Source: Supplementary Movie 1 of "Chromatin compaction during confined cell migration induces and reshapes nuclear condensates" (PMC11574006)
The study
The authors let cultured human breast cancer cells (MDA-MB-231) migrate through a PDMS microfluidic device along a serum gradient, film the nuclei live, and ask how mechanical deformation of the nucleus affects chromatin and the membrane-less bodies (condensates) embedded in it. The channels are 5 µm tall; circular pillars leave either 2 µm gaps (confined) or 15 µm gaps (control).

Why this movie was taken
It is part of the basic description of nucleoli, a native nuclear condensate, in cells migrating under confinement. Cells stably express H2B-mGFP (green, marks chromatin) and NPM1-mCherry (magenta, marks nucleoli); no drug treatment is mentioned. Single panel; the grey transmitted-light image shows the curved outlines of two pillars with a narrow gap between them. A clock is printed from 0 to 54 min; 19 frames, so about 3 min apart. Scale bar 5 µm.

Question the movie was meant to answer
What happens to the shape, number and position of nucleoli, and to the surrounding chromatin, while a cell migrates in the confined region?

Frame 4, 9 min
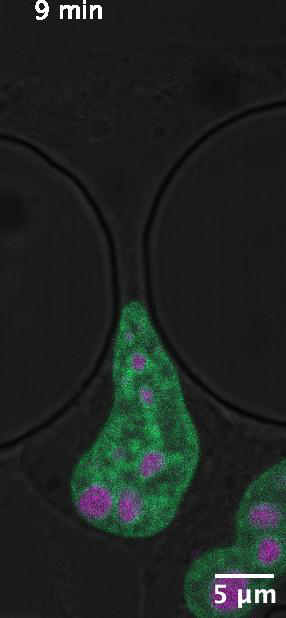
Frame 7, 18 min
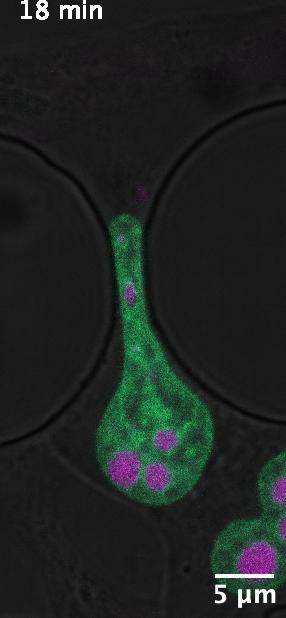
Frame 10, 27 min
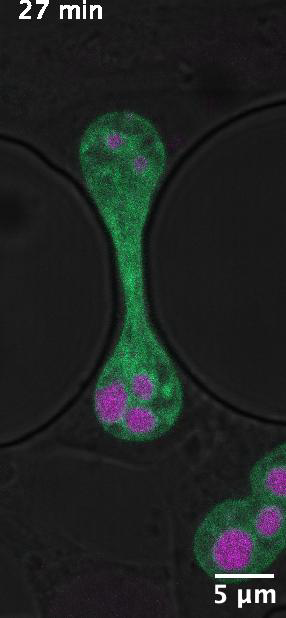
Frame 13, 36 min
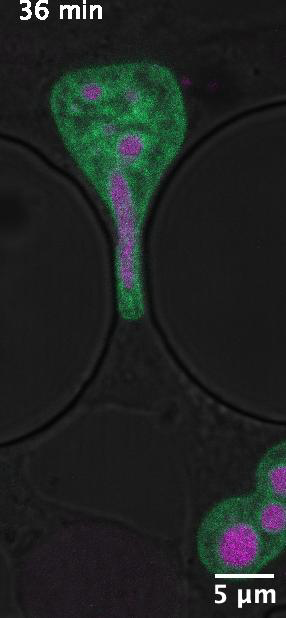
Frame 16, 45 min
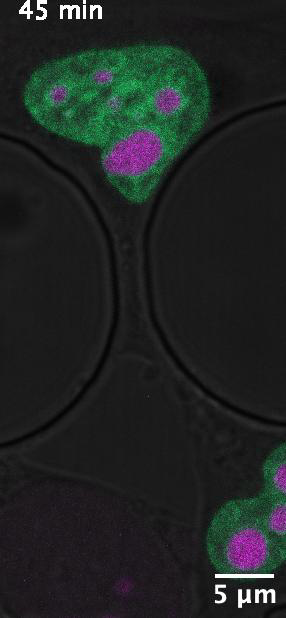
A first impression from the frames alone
The two largest nucleoli fuse in the crowded rear lobe, before either enters the neck. Seen: a thin H2B seam separates the two large NPM1 bodies from 0 to 24 min. They are in contact at 27 min and form one lobed body at 30 min, both still behind the narrowest point. One body then feeds a tongue into the neck (33 min), becomes a rod (36 min), collapses (39 min) and stays single to 54 min. Inference: fusion is triggered by loss of volume in the emptying rear lobe and expulsion of the chromatin seam, not by shear inside the neck. This would make the trailing lobe the place where confinement changes nucleolar number irreversibly. One plane and one cell; chance fusion of an already close pair remains possible.

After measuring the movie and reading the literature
Two nucleoli merge behind the gap, already published
In one filmed cancer cell squeezing its nucleus through a 2 µm gap, two neighbouring nucleoli merge in the shrinking rear part before the merged body enters the gap; the authors already show this event with arrows, and its cause is untested.

The test that would establish the cause, many passages in 3D with matched pairs in wide channels, cannot be run here. What follows is one merger in one cell and one plane.

The observation is right. Two large nucleoli sit side by side in the rear of a nucleus threading a 2 µm gap. From 0 to 21 min a gap of about 0.65 µm, filled with H2B, separates them. It narrows to 0.36 µm at 27 min and is gone at 30 min, while H2B at the seam falls from 124 to 54 grey levels, the level inside a nucleolus. At 27 min they are joined at only some thresholds, at 30 min at all six. At 30 min the joined body is still about 3.4 µm behind the neck. It passes as a rod, collapses, and shows no seam from 39 to 54 min. In a neighbouring nucleus two bodies about 1 µm apart keep their seam from 27 to 51 min, so the measurement can see a seam that persists.

The proposed cause is only partly supported. Timing favours it: the gap closes while the rear lobe falls from 110 to 51 µm². Several measurements count against a simple version. The two were neighbours from the first frame, and their gap did not change while the first third of the rear nucleus emptied. Their centre distance at 27 min was 0.97 of its 18 min value, where shrinkage predicts 0.73. The pair that did follow shrinkage did not merge, so 1 of 3 crowded pairs fused. Mean H2B in the lobe stayed flat. Expulsion of the seam is inferred. The merged section is larger than its two parts, so an out-of-plane contribution remains possible, as does chance timing.

No other opened movie labels nucleoli (0 of 2 can test it). A bilobed H2B hole in the 53BP1 movie did not give a reliable fusion when measured, and I do not count it.

The event is already published. The movie legend calls it nucleolus fusion, and Fig. 1e shows what looks like the same cell and frames, with arrows on the pair in the rear lobe. The text says merged nucleoli stay fused after exit, Fig. 6 draws condensates meeting in the trailing lobe, and a reviewer quotes an earlier claim that fusion is mainly in the rear. Fusion linked to reduced nuclear volume is also known in keratinocytes (PMC8981897). What is left is a pair of curves, gap and lobe size, from one cell.

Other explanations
1. Chance fusion of a close pair at that moment, unrelated to lobe emptying (about 25%). For: starting gap about 0.65 µm; slow coalescence is known in unconfined human nuclei (PMC6879204); Fig. 1g shows some fusion in 15 µm channels; 1 of 3 crowded pairs merged, the one closest from the start. Against: constant gap for 21 min, then closure within 9 min as the lobe halves.
2. The bodies were already bridged out of plane at 0 min (about 10%). For: one plane; fused section 26–41% larger than A+B. Against: a clear H2B ridge for nine frames that does not return from 39 to 54 min.
3. Merging started by shear or alignment in the neck (under 3%). Against: joined 3.4 µm behind the neck. The neck may help rounding.
4. Overlap without fusion (about 3%). For: internal NPM1 minimum of 0.66 in the 36 min rod. Against: one body with no H2B ridge from 39 to 54 min.

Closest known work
Nearest: PMC11574006 (source, opened): same cell, same event, rear location drawn. Left as new: only the lobe-area and seam-width curves for one cell.
PMC8981897 (opened): small adhesive islands reduce nuclear volume, condense heterochromatin and promote nucleolar fusion in keratinocytes; same volume-to-fusion idea, but whole nucleus and no constriction.
PMC6879204 (opened): coalescence of H2B/NPM-labelled human nucleoli with a growing neck and slow rounding; no confinement.
PMC8613291 (opened): simulation in which the chromatin network is a barrier to nucleolar coalescence; no constriction.
PMC12867410 (opened): review citing the source for coalescence of nucleoli under confinement.

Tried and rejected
- Conservation of nucleolar area as proof of fusion: rejected, the fused section exceeds A+B.
- Chromatin crowding in the lobe as trigger: mean H2B outside nucleoli is flat.
- Passive linear shrinkage as cause of approach: fails for A–B at 27 min and for B–C.
- A three-body merger: C appears to stay separate.
- H2B holes in other2 as a second fusion without lobe emptying: withdrawn. The hole is continuous at 0 min, solidity varies with threshold, segmentation fails at 30–40 min, and a bridge returns at 60 min.
- Neighbouring nucleus: its pair stays apart, but starts farther apart, so it is a check of method and not a matched control.
- Fig. 1e was matched to movie frames by eye, not by correlation. The neck minimum at 15 min in a check is the nuclear tip and was ignored.

